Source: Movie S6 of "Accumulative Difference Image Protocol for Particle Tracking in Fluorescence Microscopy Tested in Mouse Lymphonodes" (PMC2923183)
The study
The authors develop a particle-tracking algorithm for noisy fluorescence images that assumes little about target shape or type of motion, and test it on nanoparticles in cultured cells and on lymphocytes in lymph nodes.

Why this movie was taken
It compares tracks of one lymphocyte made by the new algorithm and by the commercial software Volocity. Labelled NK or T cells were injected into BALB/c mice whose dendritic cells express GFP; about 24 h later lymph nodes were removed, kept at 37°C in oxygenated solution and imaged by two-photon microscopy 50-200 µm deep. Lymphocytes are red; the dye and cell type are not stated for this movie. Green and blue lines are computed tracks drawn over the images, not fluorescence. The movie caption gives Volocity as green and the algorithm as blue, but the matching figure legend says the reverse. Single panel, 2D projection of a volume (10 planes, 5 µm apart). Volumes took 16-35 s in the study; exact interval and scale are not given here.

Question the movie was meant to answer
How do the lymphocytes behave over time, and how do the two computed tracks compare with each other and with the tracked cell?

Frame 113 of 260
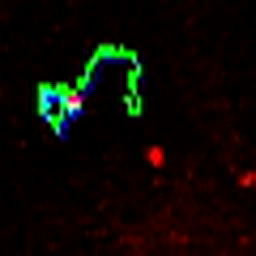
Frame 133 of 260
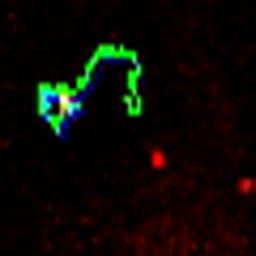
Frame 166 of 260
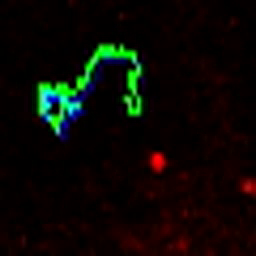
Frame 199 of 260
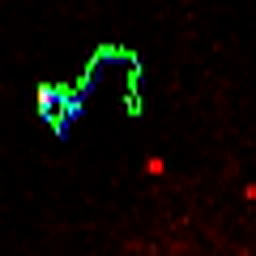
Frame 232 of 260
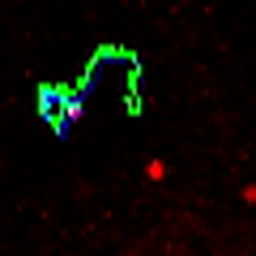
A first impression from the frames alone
The cell's last stop is at nearly the same tissue site as its first pause, once drift is removed. Using the barely travelling neighbour as a tissue landmark, I estimate by eye that the tracked cell's pause at about frames 112-119 and its stop on the spur at about 230-237 fall within roughly a quarter to a third of a cell diameter. In image coordinates the two stops look less alike because the tissue slid between them. The cell arrived by different routes: down the descending limb first, then across the tangle. A return to one pause site after a long loop could mean a local holding point, such as a dendritic cell, a stromal junction or a trapped chemokine source. Chance revisiting in confined space is the simpler alternative. If the cell after the gap is a second cell, two cells stopping at one site would be just as interesting.

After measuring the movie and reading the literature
Lymphocyte loops back near an earlier slow spot
One lymphocyte in a mouse lymph node, followed in a flattened (2D) movie and corrected for tissue drift, made a long loop and returned to within about a fifth of a cell width of a place where it had slowed, but its depth and the cause are unknown and chance is not excluded.

What cannot be tested comes first. The movie is a 2D projection without the dendritic-cell channel, so neither the depth of the two visits nor any partner cell can be checked. The claim rests on 1 return by 1 cell.

The spatial part holds. Tissue texture slides down by about 24 px over the movie. The tracked lymphocyte's positions at frames 112-119 and 230-237 are 10.2 px apart in the image but 2.5 px apart in the texture frame, about a fifth of a cell. Other drift choices give 1.4-5.25 px, always below 0.4 cell. Movie S9 proves to be the same recording and cell, and its wider field gives a similar overall drift. Between frames 219 and 237, 7 of 10 sampled frames retrace the first pass in reverse within 2.6 px and 3 do not.

The biological labels do not hold. Frames 112-119 are not the first pause, and the slowest window is 125-132; the cell then moves at nearly its median speed. Frames 230-237 are not clearly final, since the fading cell shifts again. At the second visit it is half as bright, the neighbour unchanged. I infer it was leaving the volume, probably at another depth.

Chance is my preferred reading, but only at about 0.55, because most tests run against it. Some close approach occurs in 35-44% of resampled walks. But two slow moments this close have p 0.012-0.163 over 24 definitions, and randomly rotating the post-gap path brings its end this near an earlier window in only 2.8% of cases. The pair was chosen after viewing, so these values are too small by an unknown amount. In four other movies 0 of 11 distinct testable tracks returned so tightly, too few to show absence.

The source paper partly covers this. Fig. 8E-F and the S9 caption report this cell's loop and its probable exit from the volume; Fig. 7B plots the track. I found no mention of the drift-corrected coincidence or the slowing. The nearest result is the same group's NK cell that seems to recognise a dendritic cell and go back (PMC5009809). T cells also revisit lymph-node hotspots above a random-walk null (PMC4798282). What is left as new is one 2D return with no partner seen.

Seen: the coincidence, a partial reverse retrace, the dimming. Untested: depth, cause, and whether it is one cell across the 20-frame gap. A holding point, or a passage used twice, remains possible. The original z-planes and GFP channel would decide.

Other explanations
1. Local holding point (dendritic cell, stroma, chemokine), about 0.15. For: slow-slow coincidence p 0.012-0.163. Against: near-median speed at the first visit, dim at the second, the slowest window is elsewhere. Needs GFP and z: not available.

2. A passage or strand used twice, about 0.15. For: 7 of 10 sampled frames retrace in reverse within 2.6 px. Against: 3 of 10 do not; the stretch is shorter than a cell; no structure is visible.

3. Two cells, one on each side of the gap (about frames 157-178), about 0.10. For: no signal for about 20 frames. Against: reappears about 16-19 px away, reachable, with similar brightness (31-42 against 39-43). Identity cannot be tested in projection.

4. Drift-correction artefact, about 0.05. For: the residual varies with landmark, 1.4-5.25 px, and S9 sub-regions disagree by several px (7.1 against 11.1). Against: every estimate stays within 0.4 diameter.

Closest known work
Nearest: PMC5009809 (opened), the same group's explanted lymph nodes; its Fig. 6 legend says an NK cell 'seems to recognize the DC and to go back', followed by stable contact. Same: return to a local site. Different: dendritic cells seen, 3D tracking, LPS. Left as new here: only one drift-corrected, 2D slow-slow return, with no partner seen.

PMC4798282 (opened): T cells revisit 20 µm 'hotspots' more than a random-walk null (10.5% of locations against 2.7%). Same: site preference tested against a null. Different: many cells, 3D.

PMC4865483 (opened): review of stromal and dendritic-cell guidance; no return to a pause site in the passages read.

PMC10672806 (opened): volume patrolled by T cells; no return to a pause site in the passages read.

PMC10243635 (not opened, abstract only): T-cell walks on conduits.

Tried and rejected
- Neighbour as sole landmark: it creeps relative to texture.
- Persistent-walk fit: noise term at its bound, so bootstraps were preferred. Its results, mostly against chance, are given above.
- Looser revisit test: 4 of 16 tracks returned without both visits being slow. Two S7/S13 returns of 0.02 and 0.17 px may be linking errors; frames of S7 viewed did not settle it.
- First search for the same field in other movies found no match. This was wrong: its template included the overlay. Using the overlay-free part, S9 matched.
- Using S9 to see the cell unobstructed: its own overlay covers the site, so it checked drift only.
- Duplicate frames: none identical.

